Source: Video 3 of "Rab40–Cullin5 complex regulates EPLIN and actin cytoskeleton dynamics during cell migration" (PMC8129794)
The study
The authors use the human triple-negative breast cancer cell line MDA-MB-231 to ask whether Rab40b works with Cullin5, and what this interaction does in cell migration, the actin cytoskeleton and focal adhesions. They compare control cells with cells expressing FLAG-Rab40b-4A, a Rab40b mutated in the motif expected to bind Cullin5.

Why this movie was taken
It is the control (parental cells, no Rab40b construct) for live imaging of focal adhesions; a separate movie shows the mutant. Green is transfected GFP-paxillin, a focal adhesion marker; because it is transfected, cells may differ in green signal. Red is SiR-actin, a live actin stain. Cells sit on collagen-coated glass, were kept overnight in minimal medium, and were returned to full growth medium 1 h before imaging on a Zeiss LSM 880. Single merged panel; one frame every 4 min, 70 frames, about 280 min. No clock or scale bar is visible in the frames supplied.

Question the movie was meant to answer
In control cells, where are focal adhesions located, and how do they behave and how long do they last over time?

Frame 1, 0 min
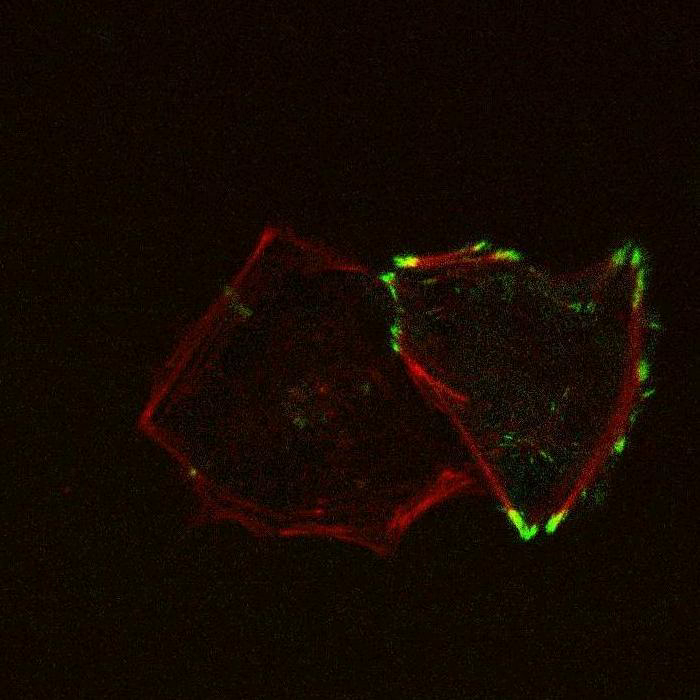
Two neighbouring MDA-MB-231 cells grip the collagen-coated glass through focal adhesions, where integrins bind collagen and adaptors such as paxillin link them to actin. In migrating cells generally, small adhesions form behind a protruding edge; those that engage actin and feel myosin II pull enlarge and mature, and they must later disassemble for the cell to advance. This control asks where that cycle runs and how long each adhesion lasts when Rab40b–Cullin5 signalling is undisturbed.

At the start, the cell expressing GFP-paxillin anchors itself mainly at its rim. Its largest adhesions sit at the corners, at the ends of thick SiR-actin bundles that run along the edges between them, which suggests the bundles are contractile cables pulling on these anchors. Smaller paxillin patches lie just outside the long outer bundle, perhaps young adhesions under a thin lamella, and a few faint, short ones lie beneath the cell body. Neither cell shows an obvious single leading edge, though growth medium returned an hour ago may be stimulating protrusion.

The neighbour has similar edge bundles but almost no paxillin signal, most likely because it took up little plasmid; its adhesions are unreported rather than absent. One frame cannot tell growing adhesions from dissolving ones.

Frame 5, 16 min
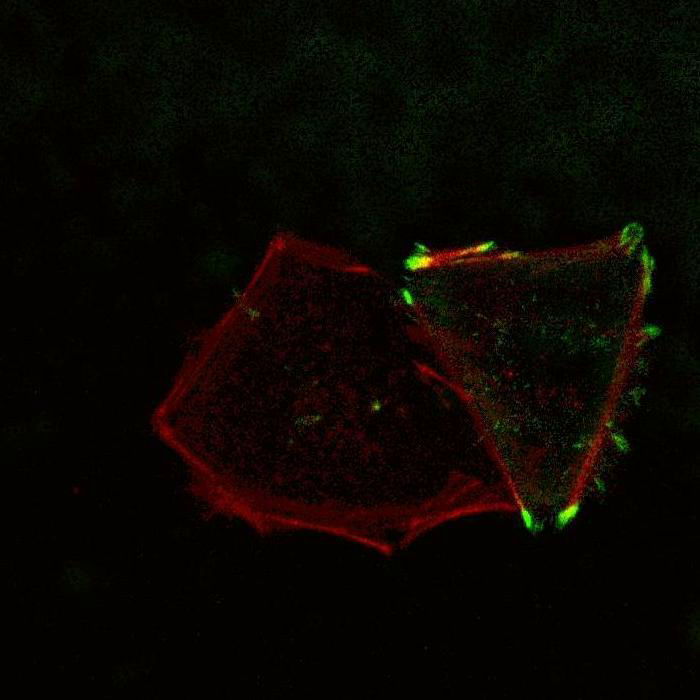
The paxillin-expressing cell turns over its adhesions at very different rates depending on where they sit. It keeps the large anchors at its lower tip for all 16 min, so adhesions loaded by thick actin bundles outlast this interval. Along the neighbour-facing side it loses the lower paxillin patches within about 4 min, and one short adhesion remains near the upper corner as that edge straightens.

On the outer side, the bowed bundle straightens and shifts inward, consistent with myosin II tension. The patches that lined it at the start fade, while small, outward-pointing adhesions appear beyond it, probably newly assembled under a thin lamella. This supports the earlier idea that such patches are young.

The concave upper edge fills in: a faint paxillin-containing sheet enters first, then an actin bundle spans the gap, suggesting protrusion followed by contractile reinforcement. The faint adhesions beneath the body change from frame to frame, but overall contrast also fluctuates, so their lifetimes remain uncertain.

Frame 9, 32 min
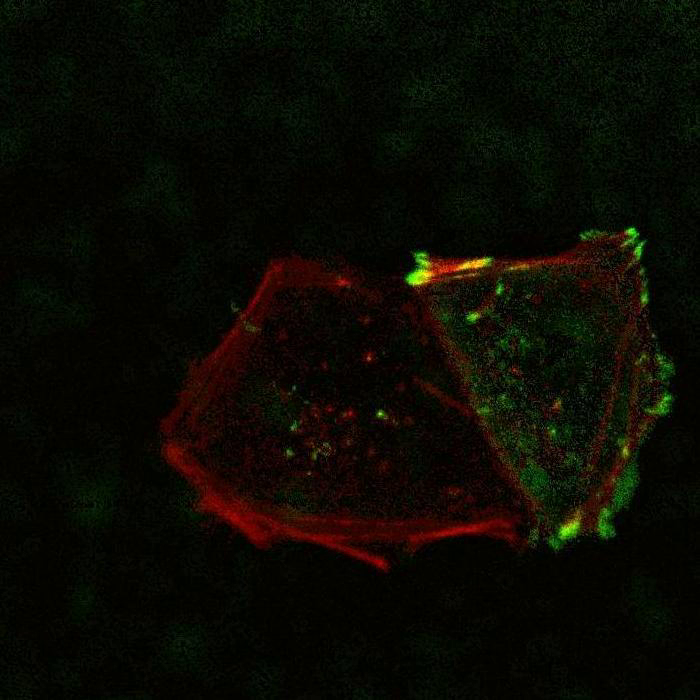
The paxillin-expressing cell now shows a clearer front, extending its outer side away from the neighbour. Small adhesions there come and go until about 24 min. The lamella then bulges, first midway along that side and by 32 min also near the lower tip, with paxillin clusters at its new margin; one of these, just outside the old outer-tip anchor, is a substantial new adhesion by 32 min. A thin actin bundle appears outside the old one, which dims, suggesting that fresh adhesions are being linked to new contractile actin.

On the neighbour-facing side the cell lets go: the small upper adhesion is gone by 24 min. The inner of the two lower-tip anchors loses more than half its area between 16 and 24 min while its bundle still looks strong, and both collapse at 28 min. Large anchors are therefore not uniformly durable, and here the grip weakens before the visible cable, so its failure may have released the tension rather than followed it. The outer tip anchor and upper corner persist.

Beneath the body, faint paxillin spots at 20 min strengthen into a pair joined by an actin patch that narrows by 32 min. At least some central adhesions thus assemble and last 8 min or more. The generally brighter ventral signal may be focus.

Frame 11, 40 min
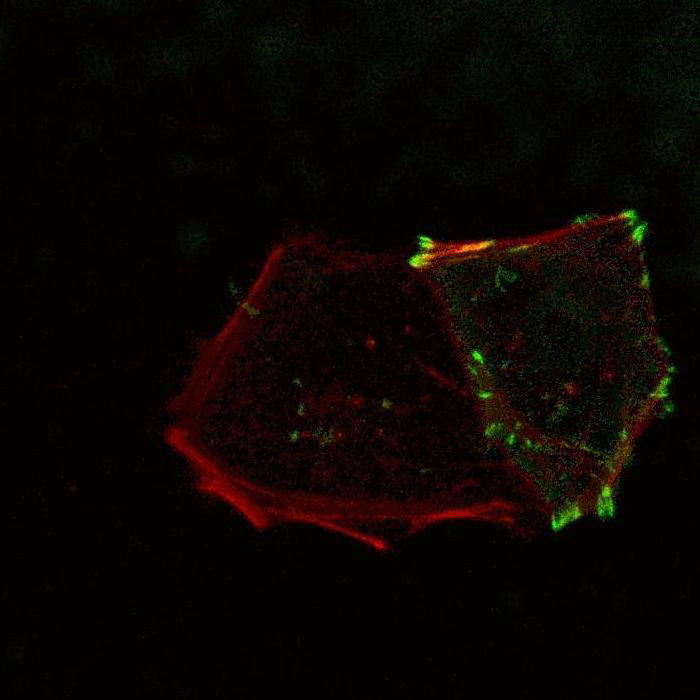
The paxillin-expressing cell rebuilds adhesion along the side it had been releasing. Along its neighbour-facing margin, small paxillin spots appear by 36 min and become a row of brighter, short adhesions by 40 min. This fits rapid assembly at sites of renewed integrin engagement. A focus shift may sharpen them, but the central adhesions fade at the same time, so focus alone is unlikely. A faint actin-and-paxillin line now runs from this row across the lower body, probably a new bundle linking both sides, while the older inner bundle along the outer side fades.

The cell also consolidates its outer advance. The thin sheets near the lower tip and at the mid-side bulge draw back by 36–40 min, but the small adhesions at the new margin hold, and the main outer bundle now runs along it, well outside its old course. At the lower tip, that bundle shifts its end from the original outer anchor to the newer adhesion beside it, which keeps growing, so tension is probably being handed from one to the other while both still grip.

The central pair weakens and is lost by 40 min, suggesting a lifetime of roughly 16–20 min. The upper-corner anchors persist on their strong actin bundle.

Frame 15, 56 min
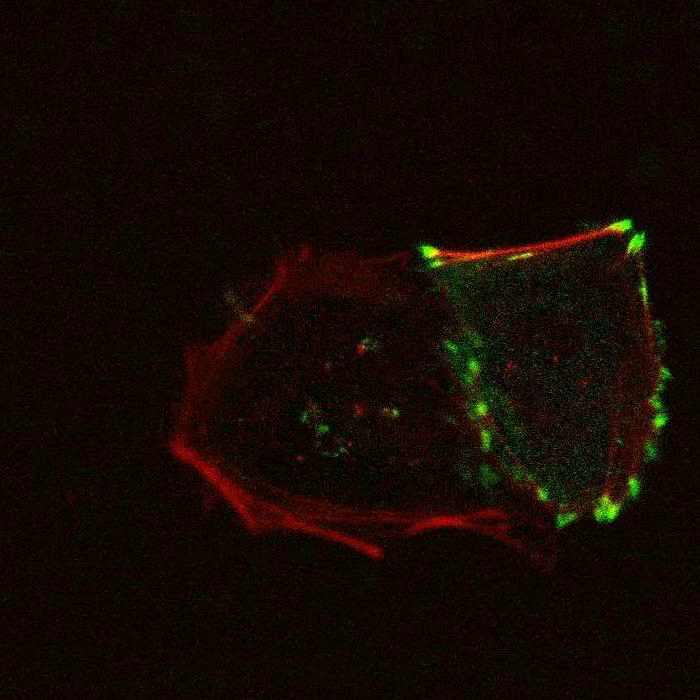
The paxillin-expressing cell consolidates adhesion on both flanks while probing outward again. Along its neighbour-facing side, the adhesions that appeared by 40 min sort themselves: those set further inward fade by 48 min, along with the faint line across the lower body, while several at the edge persist and align with a thin actin bundle. This fits selective stabilisation of adhesions that engage a contractile bundle. By 56 min, fainter paxillin patches lie beyond this row toward the neighbour, probably young adhesions under a new lamella, although softer focus could broaden them.

On the outer side, a faint sheet appears beside the lower-tip anchor at 44 min; an adhesion forms there by 48–52 min and strengthens by 56 min, completing a row along the partly filled concavity. Protrusion thus seems to precede adhesion growth.

The original outer-tip anchor, in place since the start, breaks down to faint remnants between 40 and 48 min, after its bundle had moved to the newer anchor beside it; this order fits lost tension promoting disassembly. The newer tip anchor and the upper-corner anchors persist. The neighbour extends a thin actin-containing protrusion near that tip.

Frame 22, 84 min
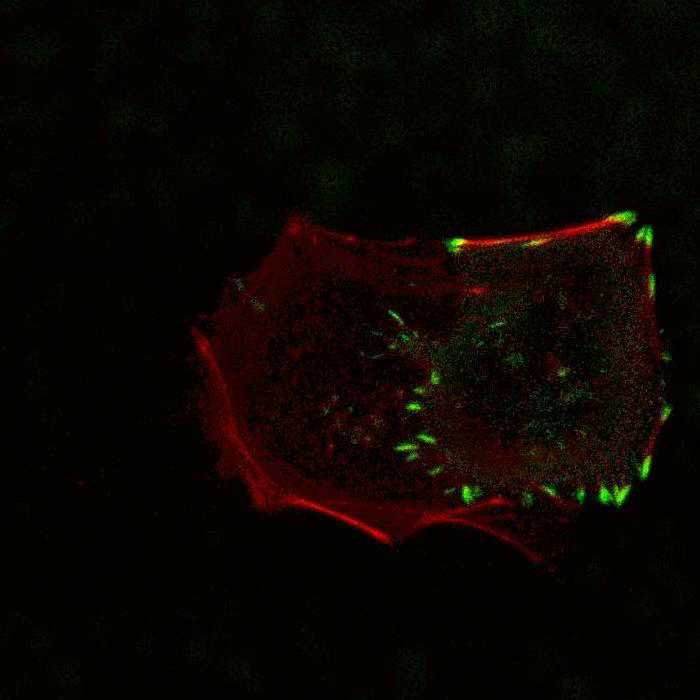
The paxillin-expressing cell now commits to advancing toward its neighbour, and its adhesion cycle runs along that edge. By 60 min, small, thin adhesions assemble ahead of the old row while that row breaks up, largely disappearing by 72 min. This corrects the idea that the row had been stabilised: it lasted only about 20–30 min. The newer front adhesions move forward as a population and by 84 min include brighter, elongated plaques pointing into the neighbour, a shape expected under traction although no thick actin bundle is visible on them. They occupy the neighbour's footprint, so the cell is probably pushing beneath it, with some overlap.

The upper anchor nearest the neighbour shifts inward as its actin bundle shortens, suggesting sliding or replacement under tension; the far corner and outer-tip anchors persist. Outer-side adhesions thin out, while new ones line the widened lower edge. The neighbour's far side retracts. Faint spots within it sharpen mainly when focus shifts, so they may not be adhesions.

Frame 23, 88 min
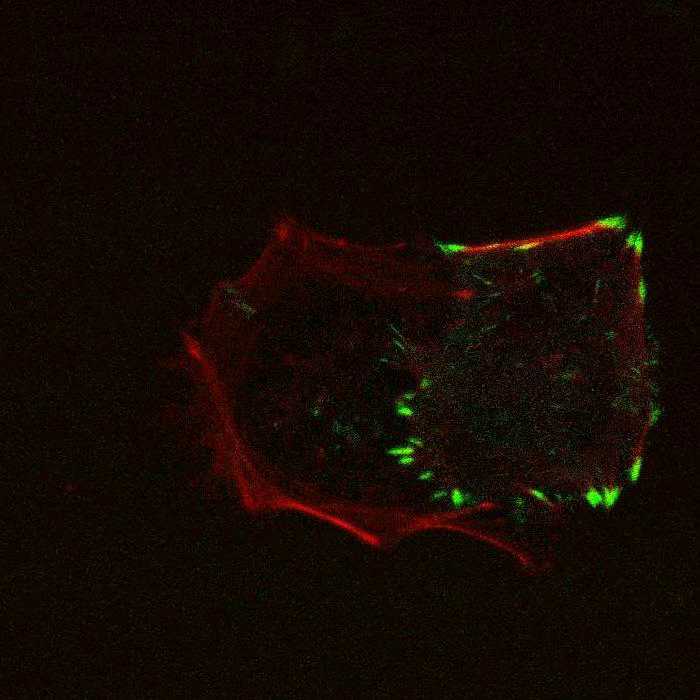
The paxillin-expressing cell pauses its advance and edits individual adhesions. The whole field, neighbour included, drifts together by about the apparent step forward, so the front adhesions beneath the neighbour mostly keep their places relative to both cells. The brighter, elongated plaques at mid-front persist, while smaller ones beside them dim. At the upper end of the front, the single bright streak becomes thin, faint streaks, suggesting disassembly or remodelling.

Along the lower edge, one small adhesion near the tip nearly vanishes within 4 min. The one aligned with a short actin bundle persists, as do the large tip anchors, consistent with bundle engagement favouring survival, though one interval cannot prove it. The upper anchor nearest the neighbour lengthens along its bundle, perhaps growing under tension.

Fine paxillin streaks emerge beneath the upper body as cytoplasmic haze drops, so a focus change may have revealed them. The neighbour shows fringed actin beyond its far edge, probably tentative protrusions where it had been retracting.

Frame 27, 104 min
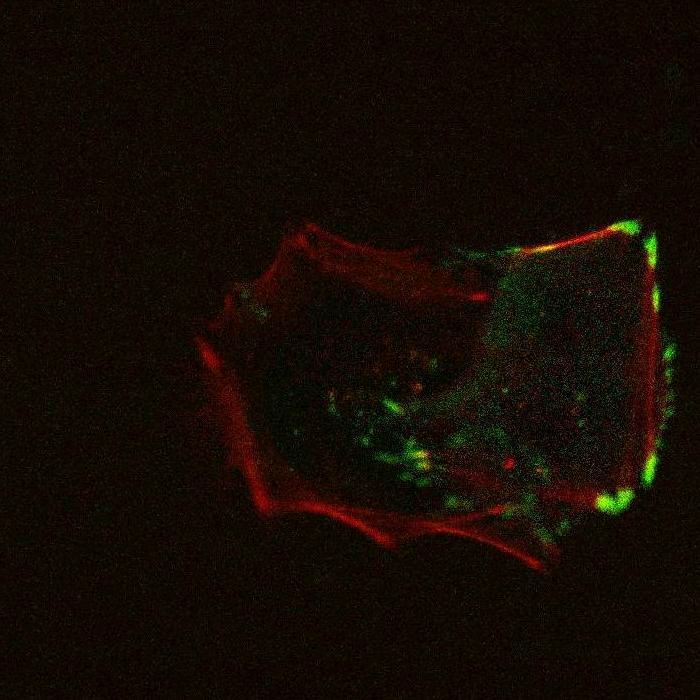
The paxillin-expressing cell concentrates its advance in the lower half of the side facing its neighbour and releases the upper half. The fine upper-front streaks are gone by 92 min. The upper anchor nearest the neighbour, present since the start, thins from 96 min and is a faint trail by 104 min, as its actin bundle shortens and the adjoining edge becomes concave. The lengthening noted at 88 min was thus probably an early stage of release rather than lasting growth.

Lower down, new elongated adhesions assemble beneath the neighbour ahead of the mid-front plaques from 96 min. The plaques persist, and by 100–104 min SiR-actin overlaps their rear ends and diffuse actin extends toward the lower tip, perhaps a contractile link forming between front and tip anchors. Softer focus at 104 min blurs this.

The bundle-associated lower-edge adhesion fades by 100 min, so bundle engagement did not ensure survival. At the same time a paxillin-rich strip pushes out past the lower edge beside the tip anchors, the first sign of a new protrusion there. On the outer side, small adhesions also brighten beyond the persistent edge bundle, suggesting renewed lamellar probing away from the neighbour.

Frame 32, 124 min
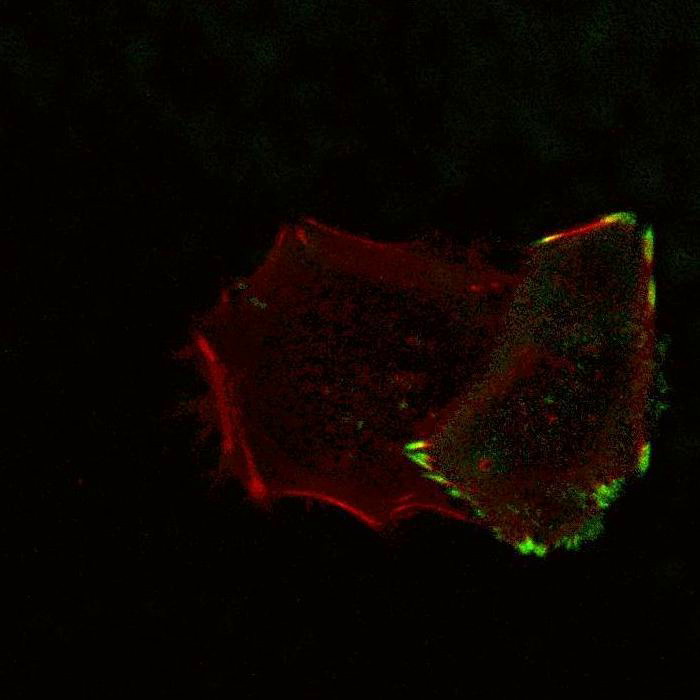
The paxillin-expressing cell stops advancing beneath its neighbour, turns that front into a tensed corner, and redirects protrusion along its lower edge. It loses the most forward adhesions first, and the solitary upper plaque by 116 min. The surviving plaques converge into a pointed cluster. From 108 min a diffuse actin band forms along the concave edge above this cluster and sharpens by 120 min, suggesting that contraction gathers the front onto its best-anchored site.

Below, the paxillin strip that emerged at 100 min becomes a broad sheet by 108 min. A small adhesion at its tip grows into a bright cluster by 120–124 min. Behind this new edge, the tip anchor that took over at 28–40 min loses its outer lobe between 116 and 124 min, while its inner lobe still holds; the faint actin line linking it to the front disappears over the same interval. This half of a large anchor thus lasts about 90 min, and lost tension is a possible reason. The far upper-corner anchors persist.

The neighbour's lower actin tail shortens between 120 and 124 min, through either retraction or displacement by the invading edge.

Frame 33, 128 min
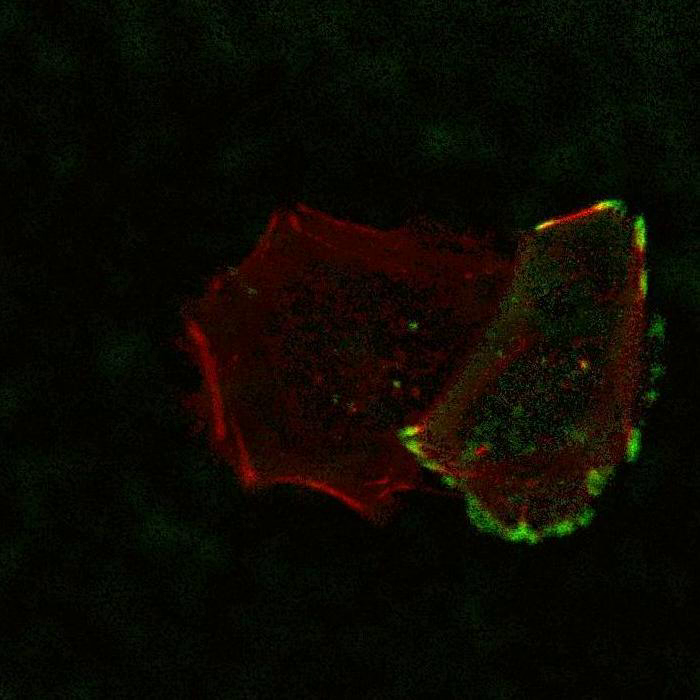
The paxillin-expressing cell fills in adhesion around its new lower lobe, turning the probing sheet into an anchored, rounded front. Allowing for a shared drift of both cells, the bright cluster at the lobe's tip holds its place, so the cell is not simply dragging it forward. On the neighbour-facing flank, the sheet edges outward and gains a broad paxillin band within 4 min. On the other flank, diffuse signal gathers into more distinct patches. No thick actin bundle reaches this rim, so these are probably young adhesions formed with little bundle-borne tension.

The outer side resumes probing, as small adhesions brighten and shift slightly beyond the edge bundle, though softer focus may exaggerate their width. At the corner beneath the neighbour, the cluster persists with thin actin along its lower margin. The far upper anchors also hold.

An outer-tip anchor survives as a compact patch behind the lobe, so release there is incomplete. The neighbour's lower tail dims more than it shortens. Paxillin spots newly visible beneath both cell bodies could be revealed by focus.

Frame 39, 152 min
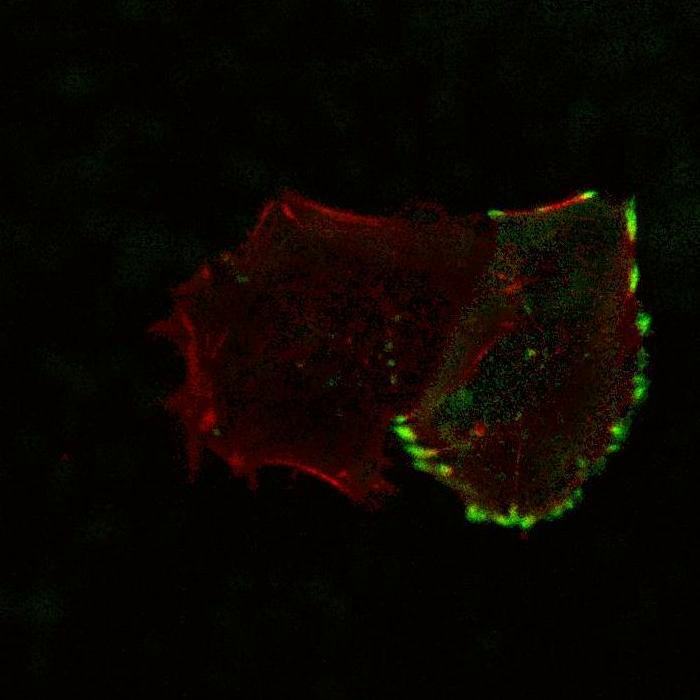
The paxillin-expressing cell stops expanding its lower lobe and matures the adhesions around it. Relative to its long-lived anchors, the lobe's rim barely advances, while its broad paxillin band resolves into discrete plaques. From about 132 min a radial actin fibre becomes clearer, running inward from the lobe-tip cluster, so the rim is no longer free of bundle support. At the corner beneath the neighbour, the cluster separates into parallel, elongated plaques with SiR-actin at some inner ends, consistent with growth along the direction of pull. The remaining outer-tip patch largely fades by 152 min, probably completing that anchor's disassembly.

The cell also re-extends its upper neighbour-facing corner: paxillin appears there at 136 min, and an actin bundle spans to it by 144–152 min, again adhesion before reinforcement. On the outer side, adhesions beyond the dimming edge bundle persist as a row, so this probing has become a more lasting margin.

The neighbour pulls its lower tail clear and, from about 144 min, sends actin spikes from its far side, perhaps turning away.

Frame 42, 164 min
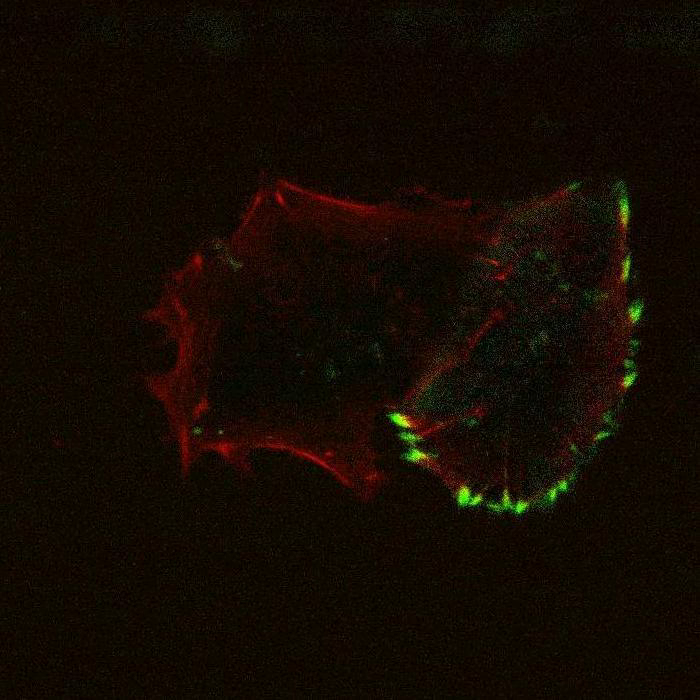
The paxillin-expressing cell pauses its spreading and reorganises its lower front from a nearly continuous adhesive rim into separate anchors under radial pull. Allowing for shared drift, the lobe and outer margin hold their positions while their paxillin signal resolves into narrower plaques. Sharper focus accounts for some of this narrowing, but not for the changes at individual sites.

At the corner beneath the neighbour, the small uppermost adhesion is lost by 160 min and the innermost plaque fades, leaving three parallel plaques. An actin fibre running inward from the middle one becomes more continuous by 160–164 min, and the diagonal bundle reaches toward the uppermost. This suggests that plaques coupled to actin are being kept, though earlier losses show such coupling is no guarantee.

The re-extended upper corner fails: its paxillin weakens from 156 min and is gone by 164 min, a lifetime of about 24–28 min, as its bundle thins. Actin reinforcement did not secure it. The adhesion at that bundle's other end also dims, consistent with shared loss of tension, while the far-corner anchors persist.

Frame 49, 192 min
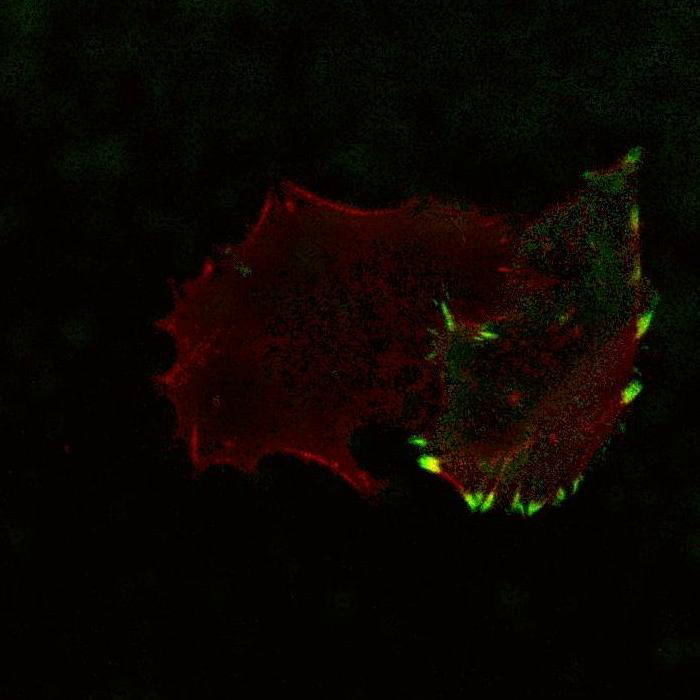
The paxillin-expressing cell reopens its advance beneath the neighbour, then narrows it to one upper corner. Paxillin spots appear beyond the diagonal actin bundle by 172 min and form an arc of small adhesions by 176 min, as expected for integrin engagement under a new lamella. The uppermost adhesion is a long streak by 180 min, and as the bundle dissipates short streaks cluster beside it. Most of the arc between is lost by 192 min, within about 20 min of forming, while the two ends persist.

At the older corner, the uppermost plaque fades by 188–192 min after its inward fibres disappear, whereas the lowest persists on the actin edge running toward the lobe. My suggestion that actin-coupled plaques were being kept therefore fails for the uppermost; sustained tension may matter more.

On the outer side, small intermediate adhesions are lost while two large ones remain, suggesting selective maturation. Relative to the glass, both creep inward and toward the lobe, so they slide or rebuild at their inner ends while still gripping. From 180 min the cell also extends its far upper corner, placing new paxillin at the tip as the old anchors behind it thin, so even those are probably being replaced.

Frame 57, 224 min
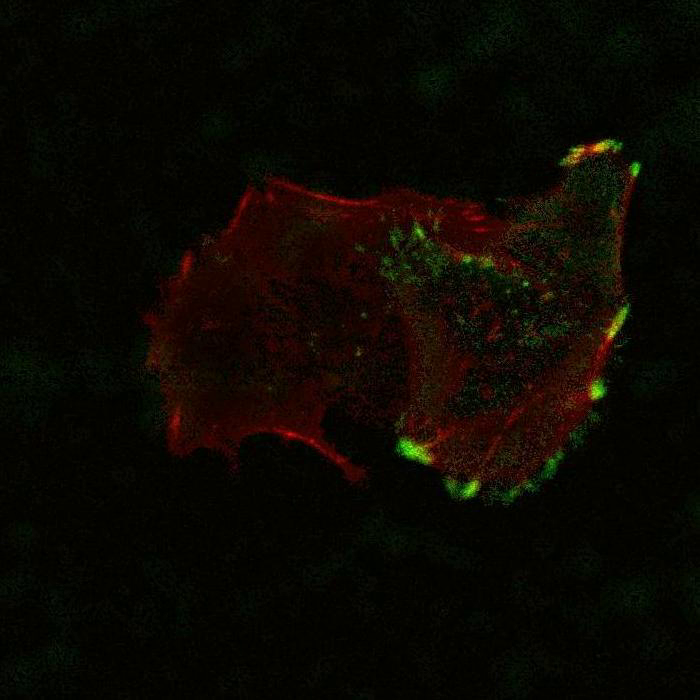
The paxillin-expressing cell renews its push beneath the neighbour by replacing adhesions as it goes. Between 196 and 204 min, new adhesions assemble ahead of the surviving upper cluster, then become a fan of thin streaks by 208–212 min. An older adhesion behind them shrinks to a spot and fades by 220 min. By 224 min paxillin patches lie further forward, with others along the adjoining actin edge, though a focus shift probably broadens them and reveals spots within the neighbour.

At the lower corner the cell loses the small upper plaque by 204 min but keeps the lowest, now over 70 min old. A fibre running inward from it toward the outer side is clear by 220 min, consistent with sustained tension. Relative to the glass, the two large outer adhesions keep shifting inward, the lower one throughout and the upper one mainly after 216 min, suggesting continued sliding at a trailing side.

The far upper corner broadens into an actin-rich adhesive edge by 204 min while the anchors behind it fade, supporting replacement there.

